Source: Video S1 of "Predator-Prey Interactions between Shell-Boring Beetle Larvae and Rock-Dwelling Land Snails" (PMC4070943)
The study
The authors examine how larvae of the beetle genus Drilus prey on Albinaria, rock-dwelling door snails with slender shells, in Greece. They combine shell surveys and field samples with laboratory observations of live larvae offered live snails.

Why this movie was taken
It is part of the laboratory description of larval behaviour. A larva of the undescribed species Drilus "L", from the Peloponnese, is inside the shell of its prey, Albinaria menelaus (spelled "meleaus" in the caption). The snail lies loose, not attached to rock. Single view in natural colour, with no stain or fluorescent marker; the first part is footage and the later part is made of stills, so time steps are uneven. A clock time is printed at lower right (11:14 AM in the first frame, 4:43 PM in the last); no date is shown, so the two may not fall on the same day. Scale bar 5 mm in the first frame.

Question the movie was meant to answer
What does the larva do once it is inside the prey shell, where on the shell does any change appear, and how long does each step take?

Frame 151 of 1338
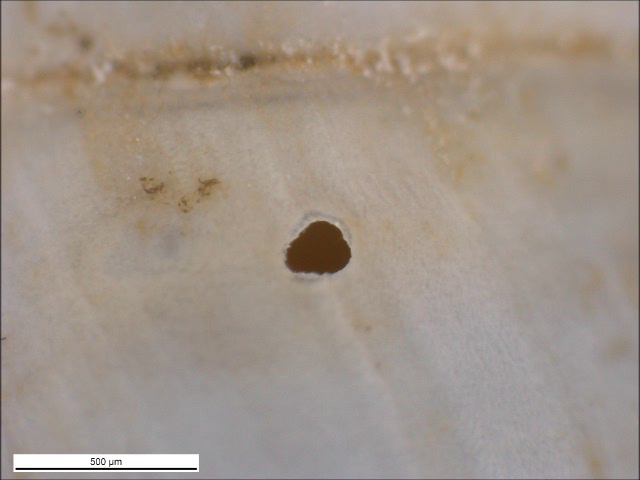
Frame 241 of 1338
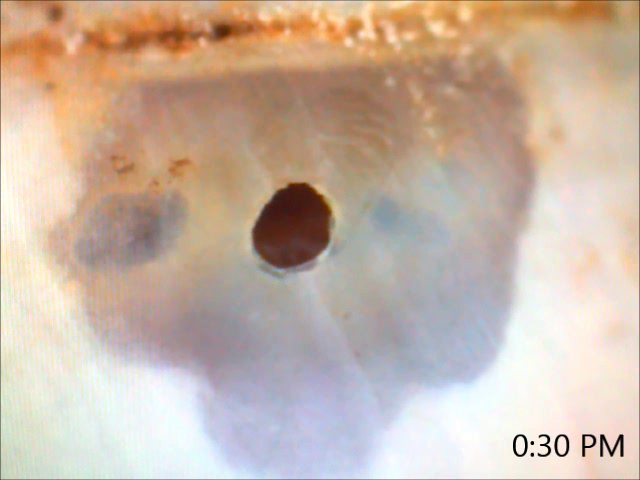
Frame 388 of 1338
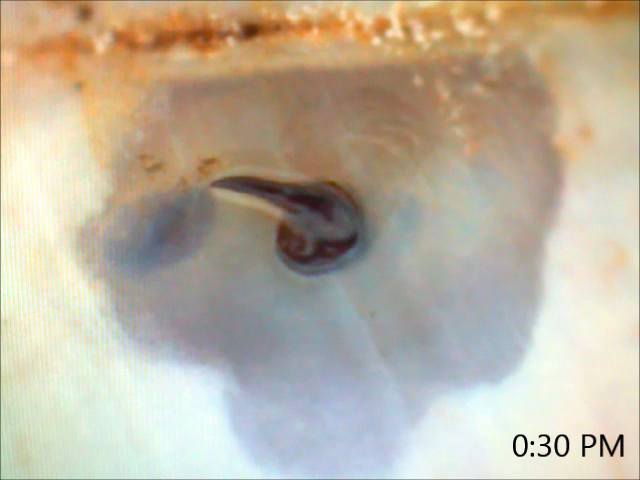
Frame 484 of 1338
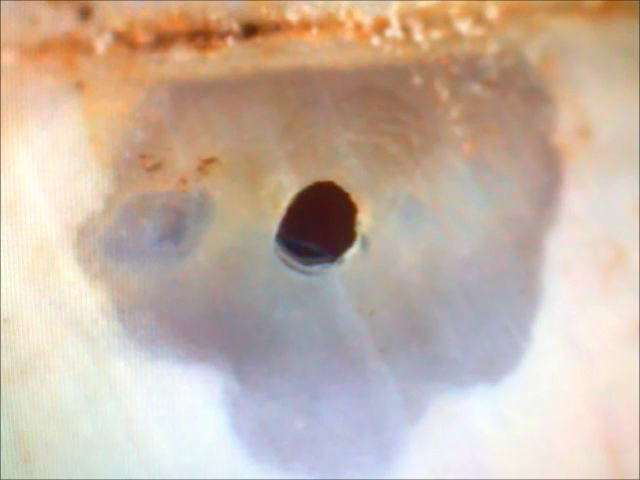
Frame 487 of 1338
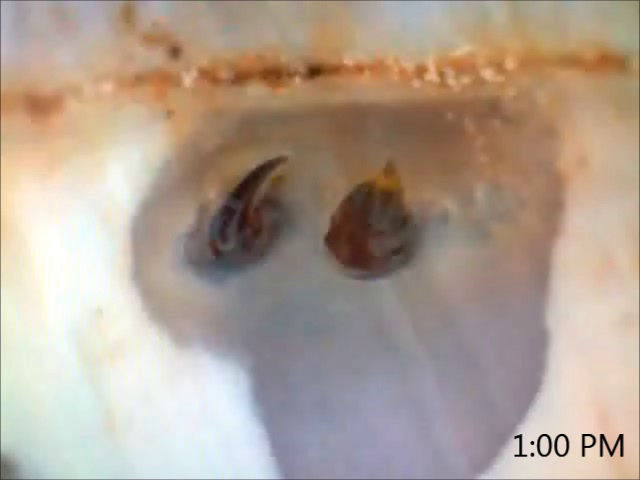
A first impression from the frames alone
The larva cuts only inside a sharply bounded translucent patch whose outer surface looks continuous. Seen: both holes and the final slot lie inside the patch. Growth lines and brown specks of the outer surface cross it without a break at 12:30 and 1:00. Between those times the patch spreads around the second hole and fills a notch in its margin, then keeps nearly the same outline to 2:03 while the holes merge. Known (cited in the notes): Drilus exit holes are described as mandible-cut without acid bevelling. Inference: the wall is probably altered from its inner side or within its thickness before cutting, by inner scraping, a softening secretion or fluid filling pores. A staged exit (prepare a window, then perforate it) is possible. The grainy margin at 2:03 leaves loss of an opaque layer as an alternative.

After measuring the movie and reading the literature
Patch around beetle's exit hole is mostly wetting
In the one exit filmed, a grey see-through patch spread through the snail shell wall only after the beetle larva's first hole was open and mostly whitened again as the larva left, which fits soaked-in fluid better than a large prepared window, although at least one small spot inside it behaved like thin wall before it was pierced.

Limits first: this is one filmed exit from one shell, and the decisive tests (drying and re-wetting the shell, a section across the patch margin, pH at the hole) cannot be run on a movie. The other movie shows only entries.

A Drilus larva that has eaten its snail cuts its way out. The first reader saw the holes inside a sharp-edged translucent patch and proposed that the wall is altered before cutting, perhaps as a prepared window. The patch is real, but it came first for only one of two holes. At 11:34 the first hole is already open, about 156 um across, and the wall around it is as white as its surroundings (ratio across the later margin 1.05; 0.71 at 12:30, 0.62 at 2:03). An earlier patch that had dried cannot be ruled out. Figure 4 of the paper shows an intermediate view, with separate haloes round the first hole and round an unpierced spot to its left. The haloes fuse, and from 12:30 to 1:00 the left margin advances about 160 um. It goes on spreading on the left to 2:03, so the outline was not stable. Growth lines are undisturbed.

The patch then fades: its lobe goes from 0.56 of surrounding brightness at 3:00 and 0.64 at 3:09 to 0.84 at 4:19 and 0.94 at 4:43. Exposure at 3:09 and 4:19 is nearly equal, and a dark surface spot keeps its contrast. Fading is incomplete and coincides with the larva leaving, so a vanishing dark body may contribute. Fluid soaking in and drying still fits best. Saliva, described by the authors as copious and possibly acidic, is the likely source but was not tested. Wetting is known to make some other snail shells translucent, one a clausiliid, but through a special periostracum that most land snails lack.

Part of the first reading survives locally. At 12:30 the left spot, soon to become the second hole, varies in brightness within its own outline, whereas the outer patch is as steady as bare shell. A third, unpierced spot varies weakly at 1:00. These behave like thin wall with something moving behind. Against a clean division, a diffuse zone round the first hole also varies, and shading by the moving jaw could add to the left spot's changes.

Softening by acid is neither shown nor excluded. The paper pictures the patch but, in the passages read, does not describe it. I rate this an ordinary wetting effect with a modest detail about local thinning before piercing, seen for one of two holes.

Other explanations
Large inner thinning (a prepared window), about 10%. For: translucent, outer surface intact, surrounds the holes, brightness varies close to hole 1. Against: absent at 11:34 with hole 1 through; margin advances about 160 um in 30 min; outer patch steady; re-whitens. Steadiness is weak evidence, since the body behind the lobe may simply not have moved.
Acid etching or softening through the patch, about 10% as main cause; not excluded as a companion. For: saliva called possibly acidic, incomplete recovery. Against: re-whitening, undisturbed lines; no chemical test.
Loss of an opaque outer layer, under 3%: specks and growth lines persist and whiteness returns.
Dark larva behind an always translucent wall, under 5% alone: sharp advancing margin, no patch at 11:34. The lobe is already 0.84 at 4:19 with the larva only part-way out. It may still contribute to fading.
Display or exposure artefact, under 5%: 11:34 is dim, 12:30 and 1:00 strongly contrasted; within-frame ratios are used and haloes appear in an independent still. An earlier patch that had dried by 11:34 cannot be excluded.

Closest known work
PMC4070943 (source, opened; nearest): same event; names jaws plus saliva and pictures the patch. Left as new: the order of hole, halo and fading, and the separation of a broad reversible change from local thin spots.
PMC12497399 (opened): says Drilus acid secretions thin shells before penetration, entrance holes bevelled, exit holes vertical without dissolution; Drilus holes in Alinda jagged with a small etched area. Dead shells; no time course and no wetting.
PMC13312610 (opened): wetting reversibly makes white shell areas more translucent by filling voids in the periostracum, in a camaenid and the clausiliid Reinia. Same optical principle; differs in needing a thick specialised periostracum which its authors say most land snails lack (this counts against simple transfer to Albinaria), and no predator.
PMC9598140 (opened): related genus Malacogaster; nothing relevant in the passages returned.
PMC3976122 (search result only, not opened): predators of Plectostoma.

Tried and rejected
A first registration gave no output and was replaced. A fixed 0.8 luminance contour followed shading, so steepest edges along rays were used; rays crossing clock text, scale bar or frame edge were discarded. Growth within the 12:30 clip: margin change about 4 px with image shifts up to 30 px, not claimed. My first claim that the patch as a whole does not vary rested on one sample point; the whole-frame map shows a varying zone round hole 1, and the claim is narrowed to the outer patch. Video S2 cannot serve as a control. Searches found no earlier wetting halo at a Drilus hole; older and closed literature was not reachable.

